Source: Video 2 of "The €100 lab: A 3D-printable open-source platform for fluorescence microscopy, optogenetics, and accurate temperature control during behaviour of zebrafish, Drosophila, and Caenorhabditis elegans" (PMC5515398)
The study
The authors build FlyPi, a low-cost 3D-printed imaging and stimulation platform with a Raspberry Pi colour camera, and test it on small model animals.

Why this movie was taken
It is part of the fluorescence tests, trying low zoom for sorting transgenic fish. Live zebrafish larvae, 3 days postfertilisation, are filmed. Transgenic animals carry HuC:GCaMP5G, a GFP-based calcium sensor expressed in neurons (green); the related figure also includes a nontransgenic animal. Excitation is a 410 nm LED set at an angle, with theatre-lighting filters; the colour camera records green and red together. The paper does not explain the bright yellow area at the top. The printed clock runs from 00:00 to 04:18, labelled "sec"; with 259 frames this fits min:s at one frame per second, but true frame timing is not stated. No scale is given.

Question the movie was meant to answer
How does green fluorescence look in each larva, and does it differ between animals?

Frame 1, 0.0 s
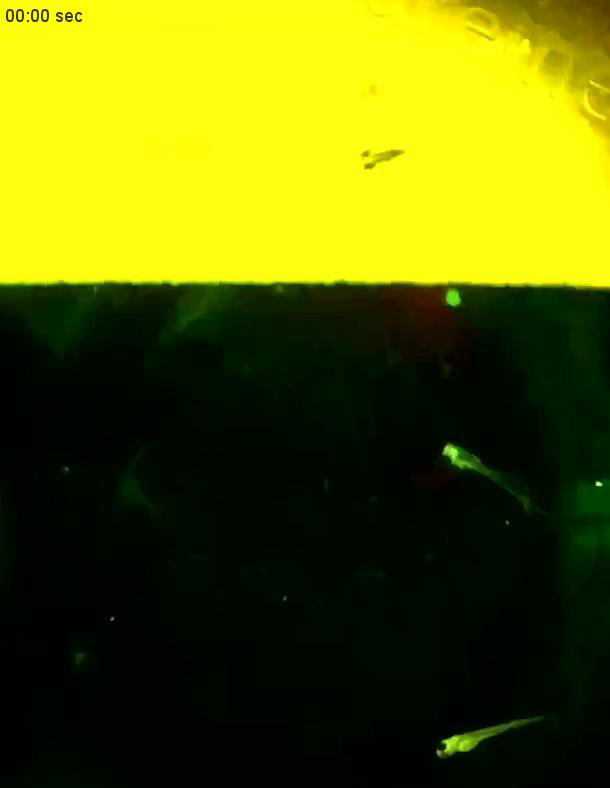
These are live zebrafish larvae three days after fertilisation, when the brain, spinal cord and pigmented eyes are formed and yolk still feeds the animal. In transgenics, the HuC promoter drives GCaMP5G in postmitotic neurons, so its signal should be strongest in the densely packed brain and continue more weakly along the spinal cord. GCaMP brightens when firing lets calcium in, but under 410 nm light, well below the calcium-bound form's absorption peak, brightness probably tracks sensor amount more than activity. The test is whether this signal separates carriers from non-carriers.

At the start, two larvae glow in the dark part of the dish. The upper one is brightest at its head and fades along the trunk, as expected for pan-neuronal expression. The lower one shows a dark eye, where melanin blocks light, and a glow extending through the head and belly into the tail, with a larger red share (red to green about 0.7 against 0.5 in the upper larva). Yolk and skin autofluorescence or scattered light could contribute to that glow, so brightness alone does not establish genotype. A third larva appears only as a silhouette with two dark eyes against the saturated area, and a fourth as a faint pair of eyes there; their fluorescence cannot be judged. A single frame cannot show whether any of them is swimming.

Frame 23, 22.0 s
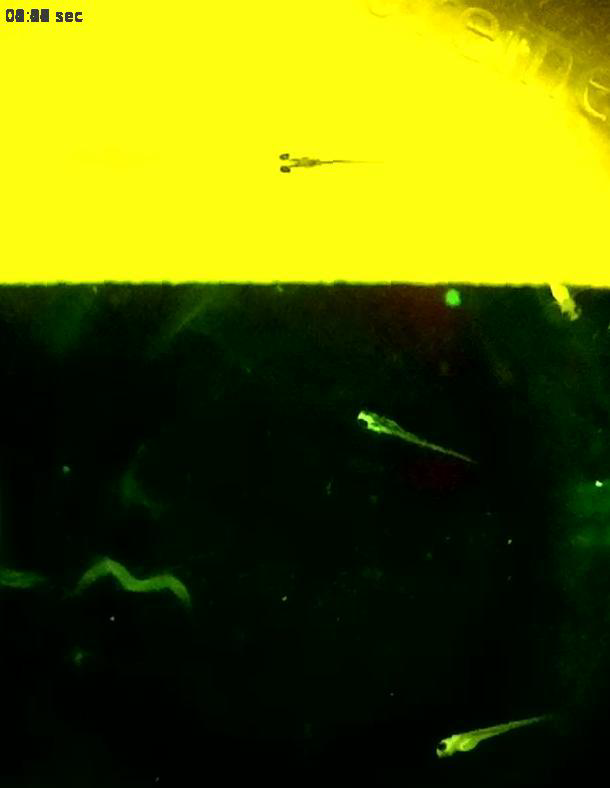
Swimming and drifting now separate the larvae. Near the edge that the upper larva is heading for, a larva that entered head-first and paused has become a wavy, even-width trace about one body length long, fitting a burst of left-right bending driven by alternating spinal motor circuits. The body moves during the exposure, which spreads its light, so the trace's dimness need not mean less GCaMP5G. A dim, diffuse glow has also just appeared behind it at the same edge.

The upper glowing larva and the silhouetted one moved head-first, slowed and stopped; such smooth slowing could be coasting or water carrying them. Once still, the glowing larva shows a bright head and thin trunk, strengthening the neuronal reading without indicating a calcium change. The lower larva never moved; its single-eyed side view suits a 3-day fish lying on its side, probably before swim bladder inflation.

The fourth larva's faint paired eyes crossed the saturated area, and its head now emerges brightly in the dark. Scattered light or autofluorescence could explain that, so its genotype remains open.

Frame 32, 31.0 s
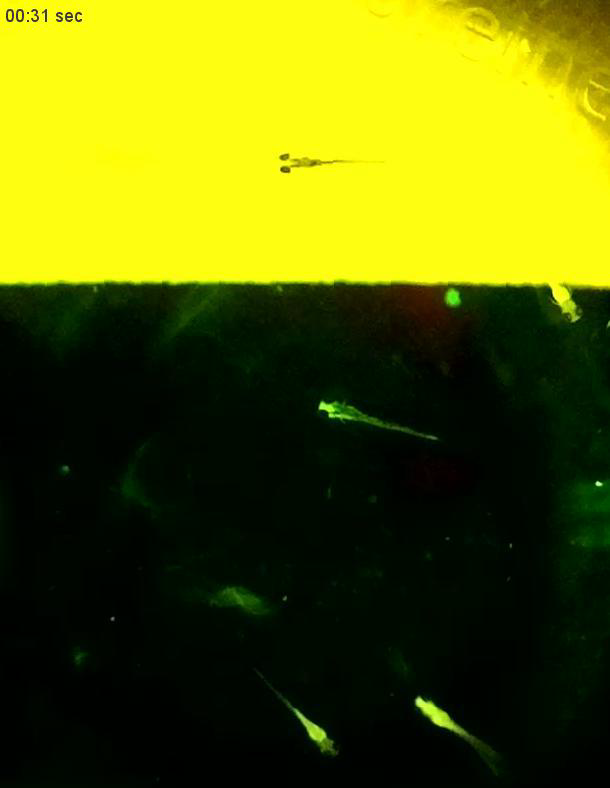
Two larvae change position in different ways. The larva that left the wavy trace becomes the one now stopped near the lower animal: it is heading that way by 24 s, slows, and settles by about 28 s with its tail straight. This fits a swim bout followed by a passive glide. Once still, its body looks brighter, so motion probably dimmed the trace. Its glow peaks behind the eyes, where hindbrain GCaMP5G and yolk autofluorescence could both contribute.

The lower larva, motionless on its side until 26 s, swings to a new heading by 28 s, then advances head-first with a smeared tail. Water pushed by its neighbour could have stimulated its lateral line, but a spontaneous turn is equally possible. The side view with its single eye is gone: the bout has rolled it roughly upright, as active swimming can right a larva that cannot yet float level. Its body looks brighter in this new posture, so the gain need not be a calcium rise.

The upper larva creeps forward and stops, still brightest at the head. A diffuse glow drifting in from the edge it faces may be another larva, blurred by motion. The silhouetted larva and the one at the border of the saturated area stay put.

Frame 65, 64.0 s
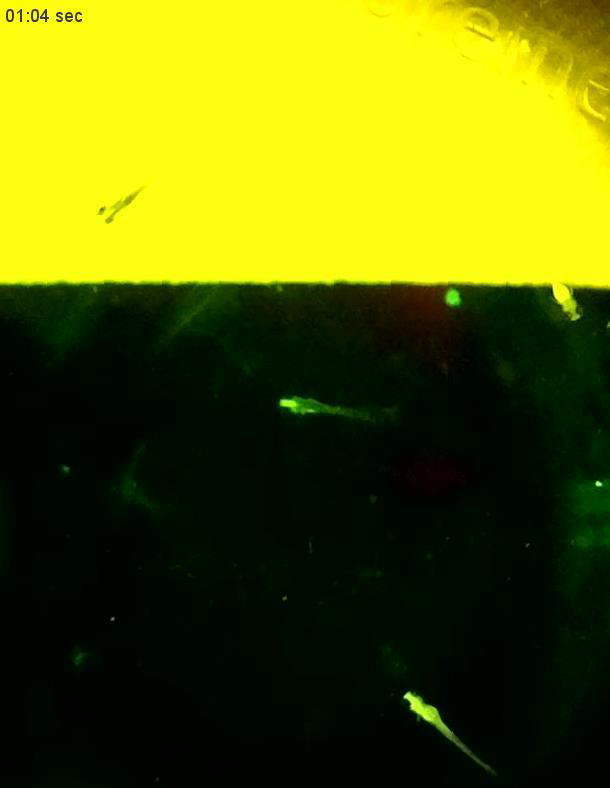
Spinal circuits appear to be driving short swim bouts separated by rest. The upper larva is still at first, advances by 42 s with a smeared tail, rests from 48 to 58 s, then smears its tail again during another small advance at 64 s. A beating tail behind a sharp head favours active swimming over the water drift I left open earlier. The trunk fades as the tail moves while the brain stays bright, so this is no sign of a calcium change. The silhouetted larva also advances, pauses, then turns and moves again by 64 s.

The diffuse glow was indeed a larva: it stops near the lower animal. The earlier arrival, whose head blurs at 42 s, bends and leaves at 43 s; the diffuse larva follows at 46 s as a wavy trace heading the opposite way and is out of sight by 48 s. One may have disturbed the other, or the timing may be coincidence. Both glowed most behind the eyes at rest, unlike the bright-headed upper larva. That may be yolk autofluorescence in weak or non-carriers, though posture and angled light could also contribute.

The lower larva ignores both departures and rests upright, then begins to tilt toward one side by about 62 s with no tail beat.

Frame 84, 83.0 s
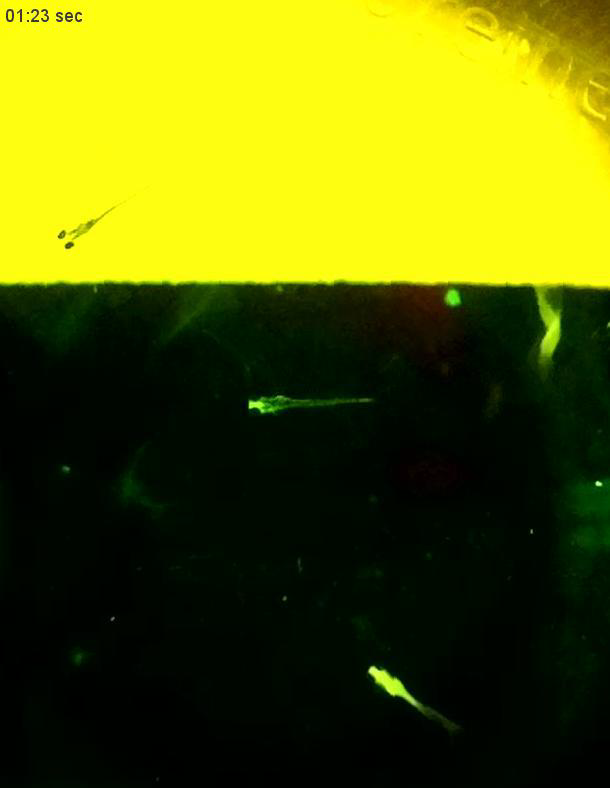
Rest and swimming alternate at different times in each larva, as expected if each one starts its own bouts. The larva at the border of the saturated area, still through 81 s, has become a twisted trace by 83 s that extends head-first into the dark. This fits a sudden bout of left-right tail bending. What triggered it is not visible.

The lower larva keeps tilting as it rests: without moving forward, it turns from an upright view to a side view with a clear dark eye by 70 to 74 s. A 3-day fish without an inflated swim bladder is hard to balance, so gravity probably tips it over once its muscles are quiet. Tail beating then starts near 75 s and the larva advances head-first, and within a frame or two the eye is lost and the upright outline returns, so swimming appears to right it, as it did near 28 s. Its brighter, more compact body is therefore weak evidence for a calcium rise.

The upper larva stops by 70 s and the silhouetted one by about 77 s. At rest, the upper larva again shows a bright head and a thin, straight glowing trunk, supporting stable neuronal GCaMP5G.

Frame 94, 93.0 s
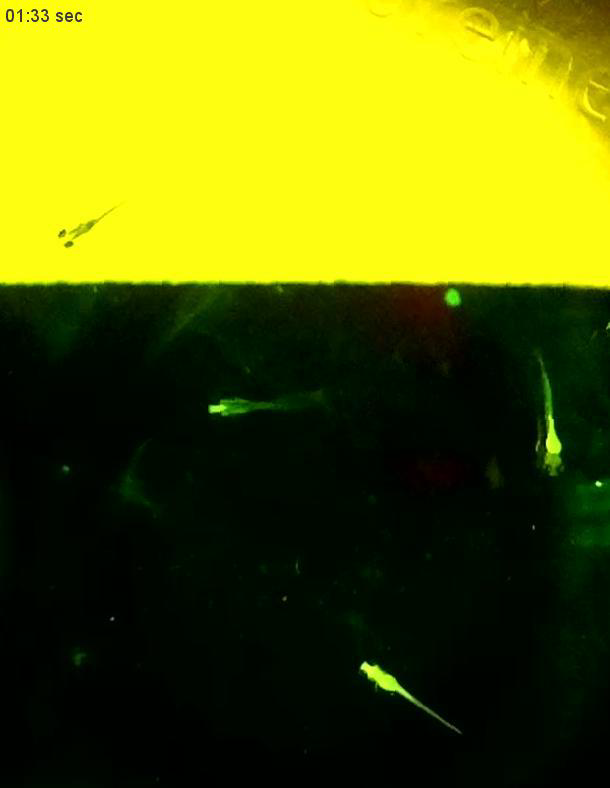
The larvae pass out of phase between swimming and rest. The larva from the saturated area continues head-first into the dark, covering most distance early and slowing by 93 s, as water drag would slow a burst once propulsion weakens. Its tail sharpens and its body now resolves: it glows well away from the saturated area, so light scattered from there is a less likely source. The glow peaks behind a dimmer head, which favours yolk autofluorescence over brain GCaMP5G, although blur and posture leave its genotype open.

The lower larva stops beating its tail by 88 s and then rests upright, yet stays bright with no obvious eye. That persistence fits a changed posture better than a swim-linked calcium rise.

The upper larva rests until 86 s, then inches forward with a smeared tail through 93 s. These frames are probably much closer together than the clock says: in the same study's circulation video a similar clock allows 18 s per heartbeat, whereas larval hearts beat about four times a second [PMC8771564]. The advance may thus be one ordinary bout. Its head stays brightest throughout. The silhouetted larva stays put.

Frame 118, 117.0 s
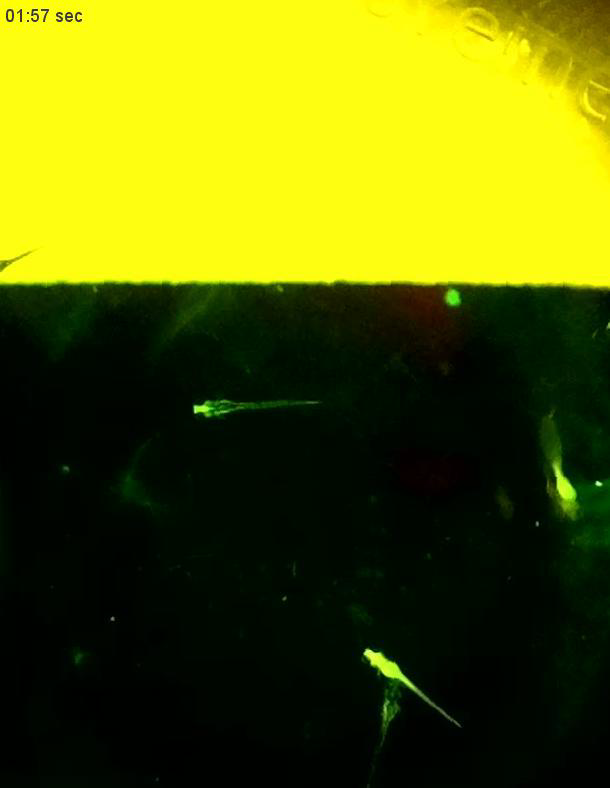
A newcomer gives the most direct fluorescence comparison so far. It enters head-first from outside the view at 103 s, is blurred at 105 s, and by about 110 s rests with its head against the lower larva's trunk. Side by side under similar light, the newcomer glows faintly and patchily while the lower larva stays bright. Uneven lighting is therefore an unlikely cause, leaving expression, yolk autofluorescence, posture or depth; the newcomer could be a weak carrier or non-carrier.

The lower larva shifts slightly as the newcomer arrives, its tail sharp throughout, so it was probably nudged by contact or displaced water rather than swimming. It shows no escape.

The larva that left the saturated area rests until 112 s, then turns and advances with a smeared tail, fitting renewed spinal drive. Its glow still peaks behind a dimmer head, even at rest, which strengthens the case for yolk. The upper larva stops by 97 s and keeps its bright head and thin trunk. The silhouetted larva moves head-first out of view until only its tail remains, then stops.

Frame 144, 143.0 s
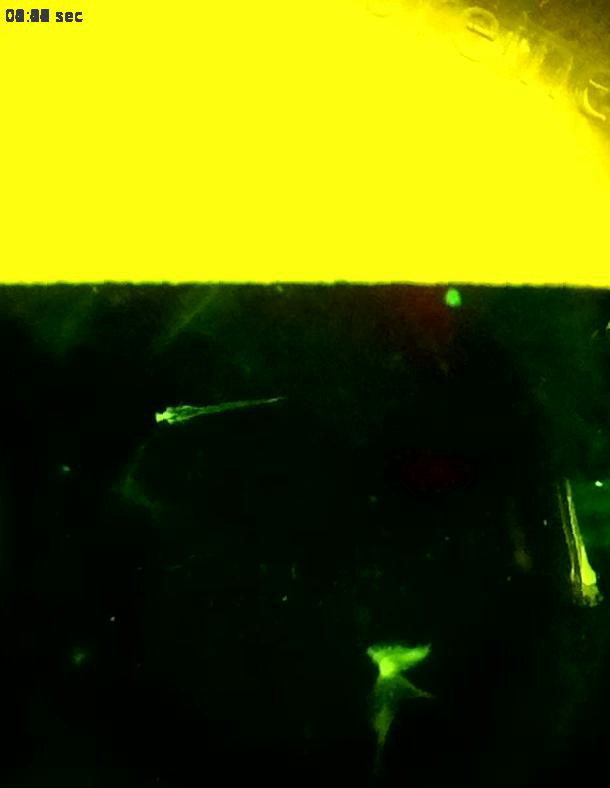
A violent movement breaks a long rest. The lower larva and the newcomer lie touching and still through 142 s, then both blur at 143 s, the lower one into a fan that suggests strong trunk bending or a fast turn. Touch can trigger a C-bend escape in zebrafish through Mauthner and related hindbrain neurons, but more than thirty frames of quiet contact make simple first touch an unlikely trigger. A spontaneous turn is equally possible, and which fish moved first cannot be told. The lower larva's peak brightness drops while the pair's summed green light does not, so its light is spread by motion rather than lost to a calcium fall.

The larva that left the saturated area swims on, its tail smeared until 126 s, then rests from about 130 s. Its glow still peaks behind the head, again favouring yolk; the doubled trunk line may be a wall reflection, so it is poor evidence for spinal cord GCaMP5G.

The upper larva advances with a beating tail, then rests from about 130 s, its bright-headed pattern unchanged. The silhouetted larva's tail leaves view by 134 s.

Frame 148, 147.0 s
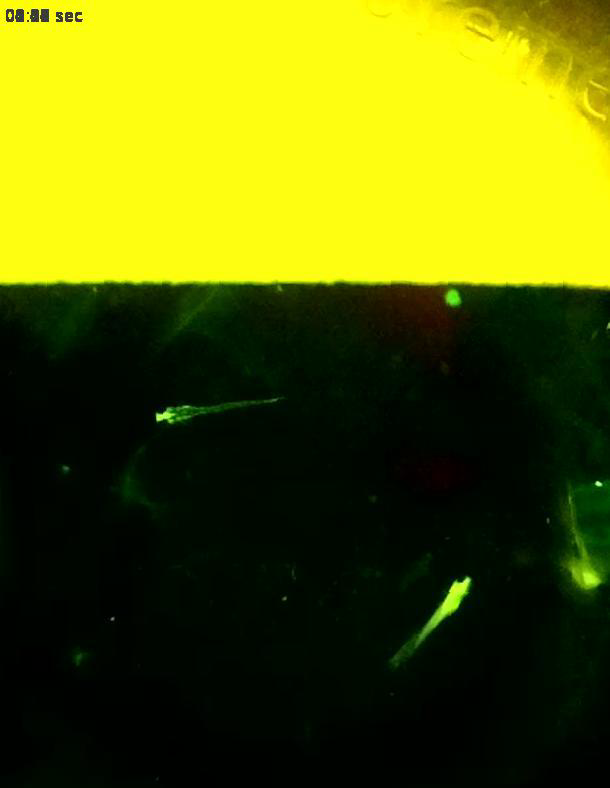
The touching pair separates, and the lower larva's violent bend becomes forward swimming. By 144 s it has turned away from its resting heading and points head-first in one line; it then advances in shrinking steps through 147 s, its tail still smeared. A large initial bend followed by weaker tail beats fits both a C-start and a spontaneous turn-and-swim, so the trigger remains open. Its body is bright again as soon as it straightens, which supports motion spreading its light at 143 s rather than a calcium fall.

The newcomer probably fled the other way: a faint curled trace behind the lower larva's tail at 144 s is gone by 145 s.

The larva at the wall rests until 146 s, then blurs around the head at 147 s, probably starting a bout. The second trunk line and a faint streak beside it fade at the same moment, strengthening the reflection reading. The upper larva rests throughout, its bright-headed neuronal pattern unchanged.

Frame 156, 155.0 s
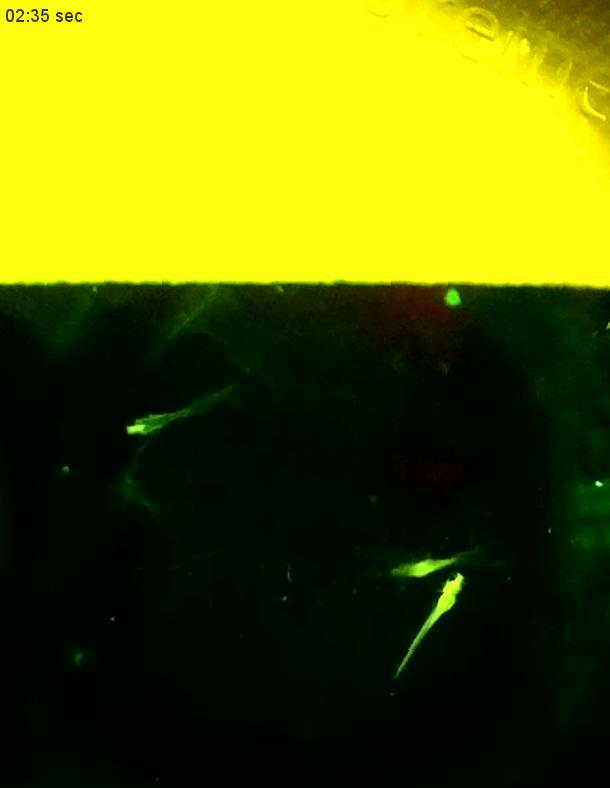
The larva at the wall completes its bout. By 148 s it has swung around to leave the wall, by 150 s it nears the lower larva's head, and it then slows to short forward steps across its neighbour's snout. Its tail stays smeared, so spinal circuits are probably still driving weak beats. Away from the wall only one trunk is visible, which strengthens the reflection reading. Beside the lower larva, under similar light, its glow still peaks behind a dim head, while the lower one is bright through both head and trunk. Uneven lighting therefore cannot easily explain that difference, though motion blur weakens the comparison.

The lower larva ends its swim by about 151 s, its tail sharp. It pivots only slightly as the neighbour passes, probably pushed by water, with no visible escape. A dark eye reappears, fitting a change in roll.

The upper larva bends its tail by 150 s and then creeps forward, still brightest at the head.

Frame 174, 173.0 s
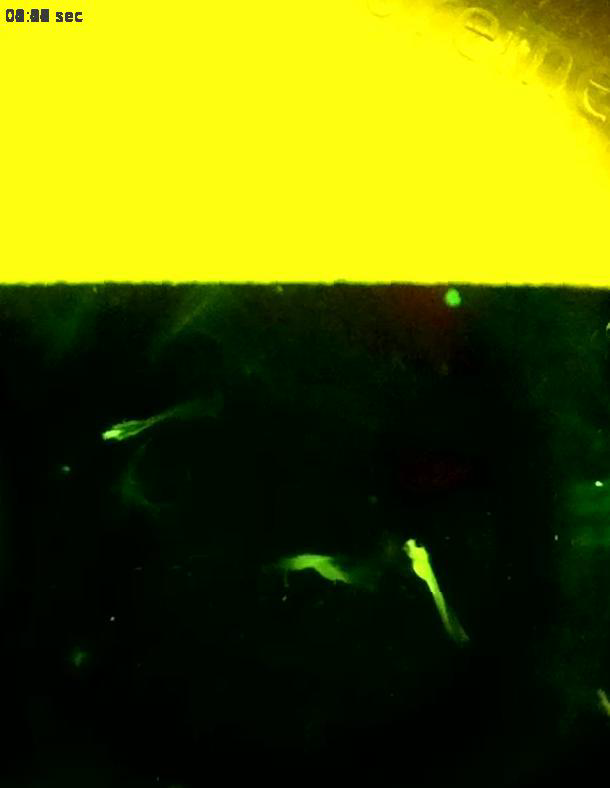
The larva that crossed its neighbour's snout finishes its bout and rests by 161 s, removing the motion blur that weakened the last comparison. At rest its glow resolves into a compact bulge behind a dim head, with a faint tail. This fits yolk autofluorescence better than pan-neuronal GCaMP5G, whereas the lower larva beside it glows in head, belly and trunk, suggesting sensor plus yolk light. A weak carrier remains possible.

The lower larva rests through 167 s and again tilts while still, its dark eye and the separate outlines of belly and trunk growing clearer. At 168 s it swings its tail to the opposite side while its head stays almost in place, as a strong trunk bend would do. Its neighbour has pivoted by 170 s and blurs into a bent shape swimming away by 173 s. Touch to its tail, or water displaced past its lateral line, could have triggered that departure, but coincidence is possible.

The upper larva rests from 158 to 170 s, then smears its tail and edges forward by 173 s, its head still brightest. A bright sliver at the far edge may be another larva arriving.

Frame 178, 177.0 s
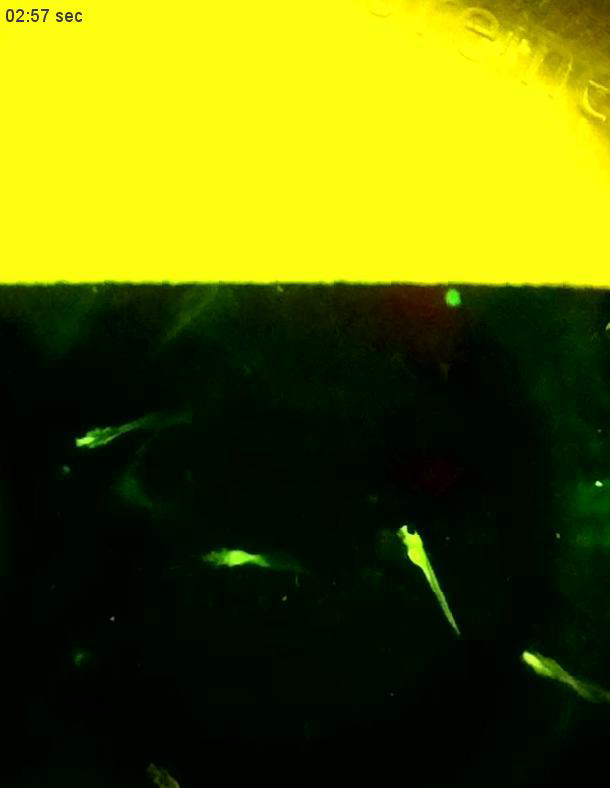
The newcomer offers a second possible pan-neuronal pattern. The sliver at the far edge was indeed a larva: it swims in head-first by 174 s and slows, glowing most at the front of its head and more dimly along a blurred trunk. That resembles the upper larva and fits brain-rich GCaMP5G, making it a likely carrier, although angled light could favour its head. A dim, mottled shape also edges in at the near border from 174 s, probably another larva but too incomplete to judge.

The larva that fled its neighbour straightens by 174 s and swims away in shrinking steps, as expected after a strong bend gives way to weaker beats and drag. Its glow gathers again behind a dim head, still favouring yolk.

The lower larva creeps forward with its tail bent or blurred until 175 s, then straightens and nearly stops, its dark eye clear. Its head and belly stay bright as its tail stops, so no swim-linked calcium change is evident. The upper larva keeps advancing with a smeared tail and bright head.

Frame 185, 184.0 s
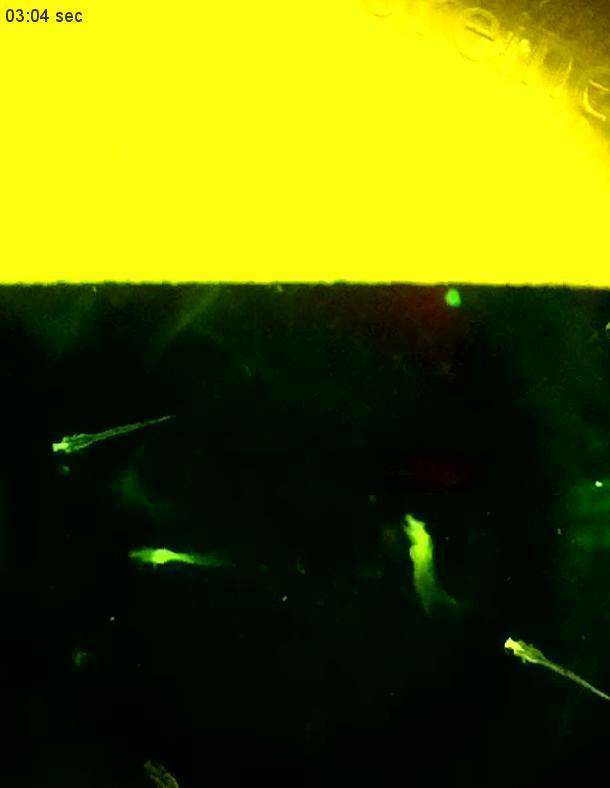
Two bouts end as a new one begins. The larva from the far edge slows to rest by about 182 s, and its sharpened body keeps the bright head and thin trunk seen while it swam. Motion blur therefore did not create that pattern, which strengthens the case for brain-rich GCaMP5G. The upper larva's tail also sharpens by 182 s, and it rests with a similar pattern.

The lower larva keeps rolling as it rests, and by 183 s it lies fully on its side, showing a dark eye in a bright head and a separate bright bulge behind it, probably the yolk sac. This supports sensor plus yolk light. At 184 s its trunk abruptly bends and its tail smears, with no neighbour touching it, so this bout was probably spontaneous. Its own loss of balance, sensed by the inner ear, could also have prompted it, as could a water-borne cue.

The larva that fled keeps advancing with a smeared tail instead of coasting to a stop, so spinal circuits are probably still driving weak beats. Its glow remains behind a dimmer head. The partly visible larva at the near border barely moves.

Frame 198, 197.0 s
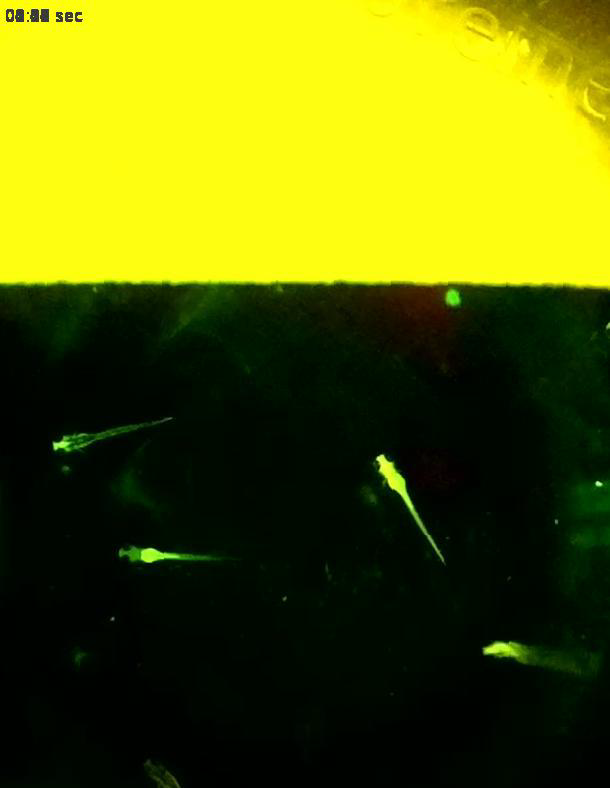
The lower larva completes its bout, and its resting posture gives the clearest genotype comparison so far. After the strong bend it straightens by 186 s and advances in shrinking steps while its tail smear narrows, then rests with a sharp tail from 193 s, as expected when spinal drive fades and water drag takes over. The bout has righted it: the side view of a moment ago has become a symmetrical one, with the head narrowed between darker flanks that are probably the two eyes. The head stays bright between them, with a bright belly behind, again fitting GCaMP5G plus yolk light, although about a third of this front part saturates the camera.

The larva that fled rests from about 188 s, also apparently in top or bottom view, with a dim head carrying two dark eye patches ahead of a compact bright bulge. Posture and blur now explain its dim head less well, favouring a non-carrier or weak carrier with yolk autofluorescence.

The larva from the far edge rests through 195 s, then by 197 s swings its trunk and smears its tail, with no neighbour nearby, so the bout was probably spontaneous. The upper larva rests throughout, its pattern unchanged.

